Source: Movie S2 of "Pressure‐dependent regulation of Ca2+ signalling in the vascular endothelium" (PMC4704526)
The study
The authors built a miniature side-viewing GRIN lens probe that fits inside an intact, pressurized carotid artery from adult male Sprague-Dawley rats. They use it to film calcium in many connected endothelial cells at once, with chemical stimulation and at different pressures.

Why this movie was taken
It records the endothelium at the baseline pressure of 60 mmHg with acetylcholine (100 µM, added to the bath outside the artery; moment of addition not stated). The endothelium was loaded with the calcium indicator Oregon Green BAPTA-1. Green is the frame-to-frame increase in temporally smoothed fluorescence, so it marks where calcium is rising at that instant, not its absolute level. Grey is a standard deviation image marking cells whose signal varied over the recording. Single panel; the field is a circle about 0.5 mm wide, dimmer towards its edge because of the lens. Acquired at 5 Hz; printed clock runs from 0.0 to 133.8 s. Scale bar 100 µm.

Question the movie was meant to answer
When and where does calcium change across the endothelial cells during acetylcholine stimulation, and how are changes in different cells related in space and time?

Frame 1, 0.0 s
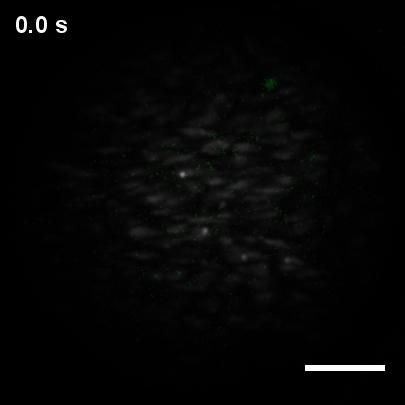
The endothelium here is a single sheet of flattened cells lining a pressurized rat carotid artery, stretched at 60 mmHg. The standard deviation image shows them as spindles sharing one orientation, probably the flow axis they adopted in life. That image summarises a long stretch of the recording, not this moment, so it shows which cells vary at some time within it, not what they are doing now.

In endothelium generally, acetylcholine binds muscarinic (mainly M3) receptors, and Gq and phospholipase C make IP3, which opens IP3 receptors on the endoplasmic reticulum. Released calcium, sustained by entry across the plasma membrane, activates nitric oxide synthase and, in many arteries, calcium-activated potassium channels, relaxing the underlying muscle. Here acetylcholine must cross the wall from outside. The experiment asks whether cells then respond together, in sequence or independently, and whether neighbours are coupled.

At this moment the sheet is nearly quiet. Oregon Green BAPTA-1 reports a distinct calcium rise in only one small patch, about the size of a cell or less, toward the edge of the field, while its neighbours show none. The fainter specks elsewhere are at noise level. The patch is probably a spontaneous, local store release, although an early acetylcholine response cannot be excluded. Steady calcium, even if high, would be invisible in this signal.

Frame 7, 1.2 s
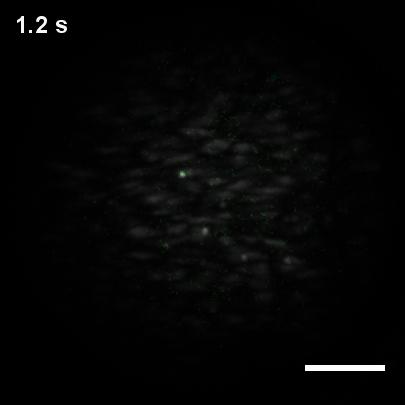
The lone active patch finishes its calcium rise while the rest of the sheet stays almost quiet. Its Oregon Green BAPTA-1 increase strengthens until about 0.4–0.6 s, then fades and is essentially gone by 1.2 s. Because this signal reports only increases, calcium there has stopped climbing; it may be at a plateau or already falling. A rise phase of about a second, somewhat stretched by the smoothing, fits a burst of IP3 receptor opening that ends as calcium inhibits the channels and pumps catch up, though brief calcium entry would look similar.

The patch neither travels nor recruits adjacent cells. Endothelial cells are generally joined by gap junctions, so any signal that passed from this one was probably too weak to trigger visible release next door.

A compact spot near the centre shows a weak increase at 0.6 s and again at 1.2 s, too intermittent to call a response yet. No coordinated acetylcholine response is evident.

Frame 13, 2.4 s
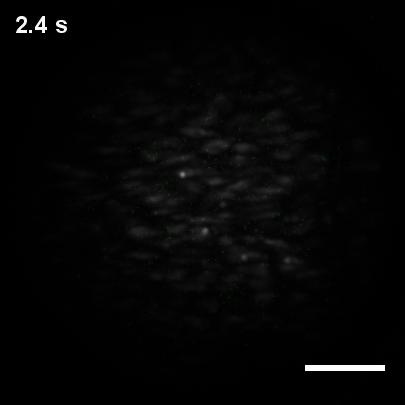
The sheet stays essentially at rest, with no acetylcholine response that cells share. The compact spot near the centre keeps a weak Oregon Green BAPTA-1 increase until about 1.4 s and loses it by 1.6 s. A second compact spot, roughly 75 µm away, shows a faint increase from about 1.4 to 2.0 s, and by 2.4 s neither is rising.

The cells between the two spots show no ordered rise, so the sequence gives no evidence of a wave passing through gap junctions. Two independent, local store releases would fit, each too small to engage its neighbours. However, both spots are rounder and shorter than the spindle cells and vary strongly over the recording, so they may be dye-rich parts of cells or rounded, possibly damaged cells; a slight wall movement could also mimic these weak rises. Acetylcholine may not yet have been added, or may not yet have crossed the wall; the quiet cannot tell these apart.

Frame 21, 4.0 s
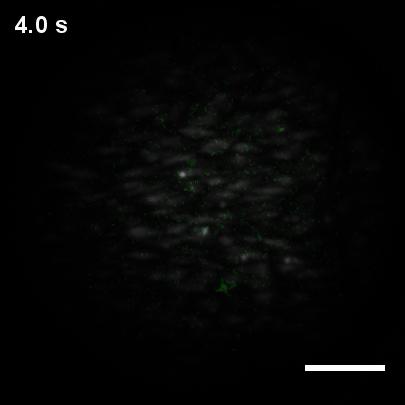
Two well-separated parts of the endothelium now start raising calcium almost together, and the sheet is becoming more active. Oregon Green BAPTA-1 begins increasing in both at about 2.6 s, roughly 200 µm apart, with no ordered rise in the cells between. A gap-junction wave would be expected to reach intermediate cells first, so these sites more likely fired independently, perhaps as the most sensitive cells.

In one, the rise extends about a cell's length along the cell axis by 3.2 s and has largely ended by 3.8 s, fitting release sites recruiting one another within a cell, possibly into a neighbour. The other stays put and is still climbing at 4.0 s, after more than a second, so release or entry there is more prolonged.

By 3.8–4.0 s, faint rises are scattered more widely, including small patches near the centre and one compact spot. This may be acetylcholine starting to act, but slight wall movement or noise could contribute.

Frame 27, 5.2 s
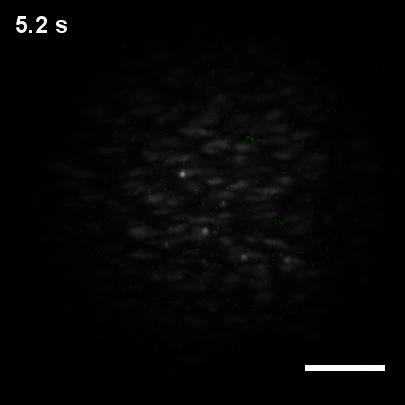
The endothelium keeps firing small, separate calcium rises at different sites, and the sheet then quietens again. The prolonged site stops climbing by about 4.8 s, roughly two seconds after it began; slower store release or sustained entry could explain this longer climb.

A cell-sized or smaller patch beside one compact spot peaks at 4.4–4.6 s and is nearly gone by 4.8 s. Another compact spot and part of an adjoining spindle cell rise until about 5.0 s, and a further patch in the upper part of the sheet is clearest at 5.0 s and fading at 5.2 s. Oregon Green BAPTA-1 shows no continuous front linking these sites, so local release in individual cells, probably through IP3 receptors, fits better than a spreading gap-junction wave.

The increase in activity suggested at 4.0 s has not been sustained. A weak early acetylcholine effect remains possible, but spontaneous activity would look the same.

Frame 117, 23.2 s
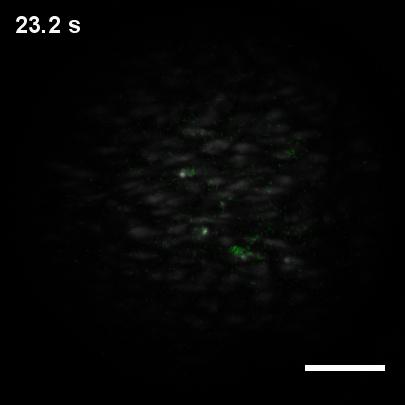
The endothelium is still mostly quiet, but scattered cells now mount calcium rises well above any before 5.2 s. The first come in two pairs about 180 µm apart. A cell near the lower compact spots begins at about 7.2 s and fills lengthwise by 8.8 s; a neighbour some 35 µm away follows at about 9.2 s. Toward the upper edge another cell begins at 7.8 s and its neighbour, again about 35 µm away, 0.4 s later. The rises may have reached these close neighbours, but go no further. Two lone sites fire at 12.0 and 12.6 s. Solitary, non-spreading spontaneous rises are known in this preparation (PMC4836367).

The simultaneous flash of compact spots at 19–20 s is wall movement: the spots shift together, then return by about 21 s.

The first cell, or one beside it, rises again from about 21.6 s and fills roughly 45 µm along the cell axis by 22.6 s before weakening at 23.2 s. Release sites recruiting one another through calcium-sensitive IP3 receptors would explain this growth. About 125 µm away, a compact spot rises strongly from 21.8 s; by 23.2 s it has stopped and the adjoining part of a spindle cell is rising, which makes it more likely part of a responsive cell. No front links these two sites. Acetylcholine may be engaging the most sensitive cells, but spontaneous activity remains possible.

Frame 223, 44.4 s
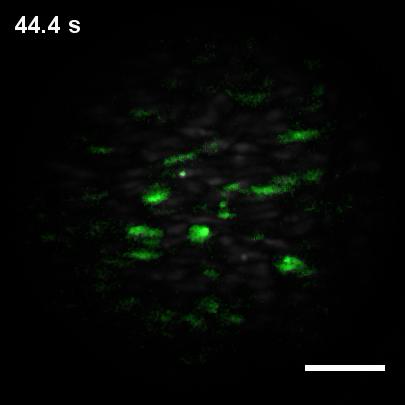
The endothelium switches from sparse calcium rises to a response across the whole visible sheet, which fits acetylcholine having crossed the wall and driven IP3-dependent release. A few scattered cells lead from 23.8 s. From about 26 s cells in the right-hand and lower-central sheet join, and recruitment then spreads toward the left along the cells' long axis. The typical cell first fires strongly at about 29.6 s, the far left at 31–33 s, an apparent spread of roughly 80 µm/s. The order is loose, since near neighbours often differ by two seconds. Signals passing between cells could produce it, but so could uneven arrival of acetylcholine or uneven sensitivity; sensitive regions carry more M3 receptors (PMC4836367).

Cells then fire again and again, at first about every 4 s. The cell bearing the lower compact spot peaks near 28, 32, 36, 40 and 44.6 s. This spacing fits IP3 receptors opening, being inhibited by calcium, and recovering as pumps refill the stores.

After the first spread, cells soon fall out of step: different groups rise while others pause. Neighbours can still fire in sequence, and between 41.2 and 43.2 s rises shift across adjacent central cells, perpendicular to their long axis, at very roughly 20 µm/s. Passage of IP3 or calcium between cells could do this, though staggered independent oscillators would look similar.

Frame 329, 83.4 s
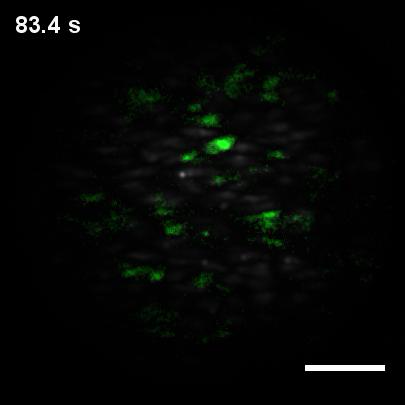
The endothelium is still oscillating about 50 s after the sheet began to respond, so acetylcholine is driving repeated calcium rises rather than one transient. Up to 58.0 s cells fire about every 5 s, slower than their first cycles, and the sheet as a whole is no more in step than chance would give. The clock then jumps to 76.0 s, so the cycles between are unseen. Continued cycling needs pumps to refill the stores; calcium entry probably helps.

Cells are now partly grouped in phase. Few rise at 76.6–78.2 s, but by 79.4–80.2 s many central and lower cells do, about a fivefold larger active area. The lower group mostly stops by 81.4 s while clusters elsewhere fire, and three upper-central sites active at 78.2 s rise again by 83.4 s. Coupling between neighbours could align them, but no single front crosses the sheet, and similar intrinsic periods could drift into step by chance.

The bright compact spot left of centre rises at 79.4 s, and by 80.2 s the increase extends roughly 40 µm along its cell, so it probably belongs to a responsive cell. In contrast, many cells in a strip through the lower centre, including the lower compact-spot cell that fired about every 4 s until 57 s, now rise much more weakly. They may have become less responsive, but a local change in focus or wall position would look the same.

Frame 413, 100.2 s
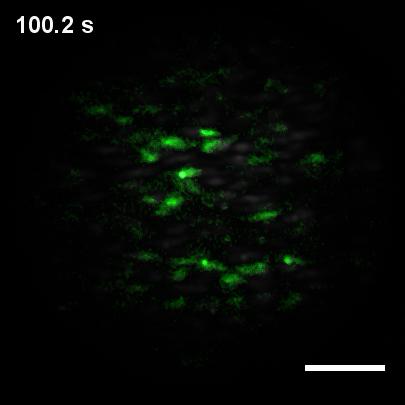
The endothelium keeps oscillating 70 s after the sheet began to respond. Acetylcholine signalling and store refilling still sustain the cycle, but it has settled to a slower pace: the typical cell now fires about every 5.2 s, against about 4 s in the first cycles. Cells keep their own periods. The cell bearing the bright compact spot starts rising near 89.5, 94.2 and 99.0 s, close to 4.8 s per cycle, whereas an upper-central cell that begins at about 82.7, 88.3 and 94.3 s is only restarting at 100.2 s, close to 6 s.

The sheet shows partial, shifting grouping, the clearest of the record so far apart from the first spread. Few cells rise at 97.0 s, but many do by 99.0–99.6 s, as activity passes from right-hand and central cells toward left and lower ones. The compact-spot cell leads the neighbour just below it by 0.4–0.7 s in the cycles near 95 and 99 s, a repeated order that favours coupling but would also arise from oscillators with similar periods and a fixed phase lag. Any coupling is evidently incomplete: a lower-central cell rises at 97.6–98.2 s while most cells around it pause.

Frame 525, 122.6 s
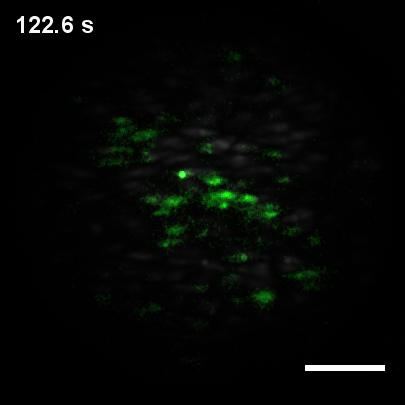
The endothelium is still oscillating about 90 s after the sheet began to respond, so acetylcholine keeps driving release and the stores keep refilling. The cell bearing the bright compact spot starts rising at 118.0 s and again by 122.4 s, so its period remains near 4.6 s. The last of these rises starts at the spot and then spreads along the cell, but in several earlier cycles, from about 99 to 113 s, the spot and its cell rise together or the signal about 25 µm along rises first. The spot is therefore not a fixed starting point. A lower cell with its own compact spot also fires, at 120.0–120.6 s. This is not the lower compact-spot cell that fired every 4 s early on, which now gives only weak rises.

Cells are drifting apart in time. These two compact-spot cells rose almost together near 100 s, but now they are about 2 s apart; the lower one needs 6–7 s per cycle, so distinct cell-specific periods explain the shift better than one shared pacemaker. The grouping across the sheet has fallen to the level expected by chance.

Activity still moves among neighbours, from central cells at 117.4 s to a tight upper-central cluster at 118.6 s, then to the upper-right, before central cells restart by 122.0–122.6 s. Local coupling could group these cells, but an upper-central cell was already rising at 117.4 s, which weakens the case for a simple travelling wave.

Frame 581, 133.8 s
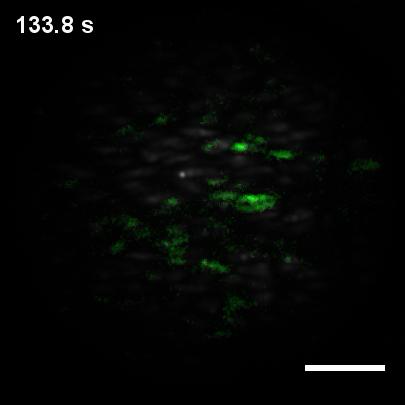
The endothelium is still oscillating when the recording ends, about 104 s after most cells first fired, but the response is running down. Each active site now fires roughly a quarter less often than in the first half-minute of the response, and its rises are typically about a fifth smaller than in the cycles before the clock gap. Receptor desensitization or incomplete store refilling could cause this, and dye bleaching could add to the loss of size. An upper-central pair of cells rises at 128.6–129.2 s and one is rising again by 133.2–133.8 s, so its period is still near 4.8 s.

An ordered local sequence starts at the bright compact spot at about 131.2 s. The rise reaches the neighbour just below by 131.8 s and fills its own cell lengthwise by 132.6 s; by 133.2–133.8 s the spot is no longer rising while cells about 100 µm away are, roughly 40–50 µm/s. Passage of a signal from cell to cell could produce this.

However, those central cells were already rising as the spot began at 122.6 s, and at 113 s they led it. The changed lag favours oscillators with different periods, perhaps weakly coupled, so this may be a wave of phase alone. No front crosses the whole sheet, and its cells are no more in step overall than chance would give. Blocking communication between cells would help separate these explanations.

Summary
Acetylcholine probably releases stored calcium in endothelium through muscarinic receptors, IP3 and IP3 receptors; in this preparation the rise survives without external calcium but needs store pumps (PMC4836367). Calcium then closes those receptors and pumps reset the store, so each cell can fire repeatedly. Until about 24 s the sheet showed only local rises, some followed by one neighbour about 35 µm away. Recruitment then crossed the visible sheet at about 26–33 s, spreading loosely along the cells' long axis at roughly 80 µm/s, and firing continued to 133.8 s.

Cycles slowed: typical intervals rose from about 4.2 s in the first cycles to 5.0 s by 40–58 s and 5.4 s later, with individual periods of about 4–6.5 s. By the end each site fired about a quarter less often, and rises were smaller. The clock jumps from 58.0 to 76.0 s, so continuity there is inferred; afterwards a strip of lower-central cells signalled far less, perhaps through focus.

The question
Partly answered. When and where calcium rises is clear: local events first (0.0, 8.6, 22.6 s), one ordered recruitment (26–33 s), then repeated rises across the sheet (44.4, 100.2, 133.8 s). Firing is weakly grouped in time just after onset and again at 77–105 s, otherwise no more than chance. Cells 25–40 µm apart correlate slightly, and beyond 40 µm hardly at all. Neighbours often fire in sequence, at roughly 20–50 µm/s, but after onset no front crosses the sheet. This favours separate cellular oscillators, perhaps weakly coupled. The movie cannot prove or exclude transfer between cells, and shows neither falling nor steady calcium. In Movie S1, a field I could not match to this one, fluorescence climbs about 4 s after acetylcholine appears and stays raised to 39.8 s. Here the time of addition is unknown.

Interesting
1. The first response is ordered, yet order is soon lost. Uneven acetylcholine arrival, uneven sensitivity or cell-to-cell signalling could each set that first order. Confidence in the spread is good, in its cause low. Test by repeating the stimulus in one field and applying acetylcholine from inside.

2. Sequences between the same neighbours reverse: in 107 of 149 pairs 22–45 µm apart, each member leads in at least a fifth of cycles. Reversals are also reported in this preparation (PMC4836367). This suggests shifting phase without a fixed pacemaker; confidence is good. Coupling need not use gap junctions, since resistance-artery work found little role for them in IP3-evoked waves (PMC12243451). Test by comparing lag with period difference before and after blocking communication.

3. Cells slow and then weaken. Receptor desensitization, slower store refilling or dye loss could explain this; slowing is fairly certain, its cause unknown. Test with a ratiometric indicator while varying dose, blocking calcium entry or inhibiting store pumps.

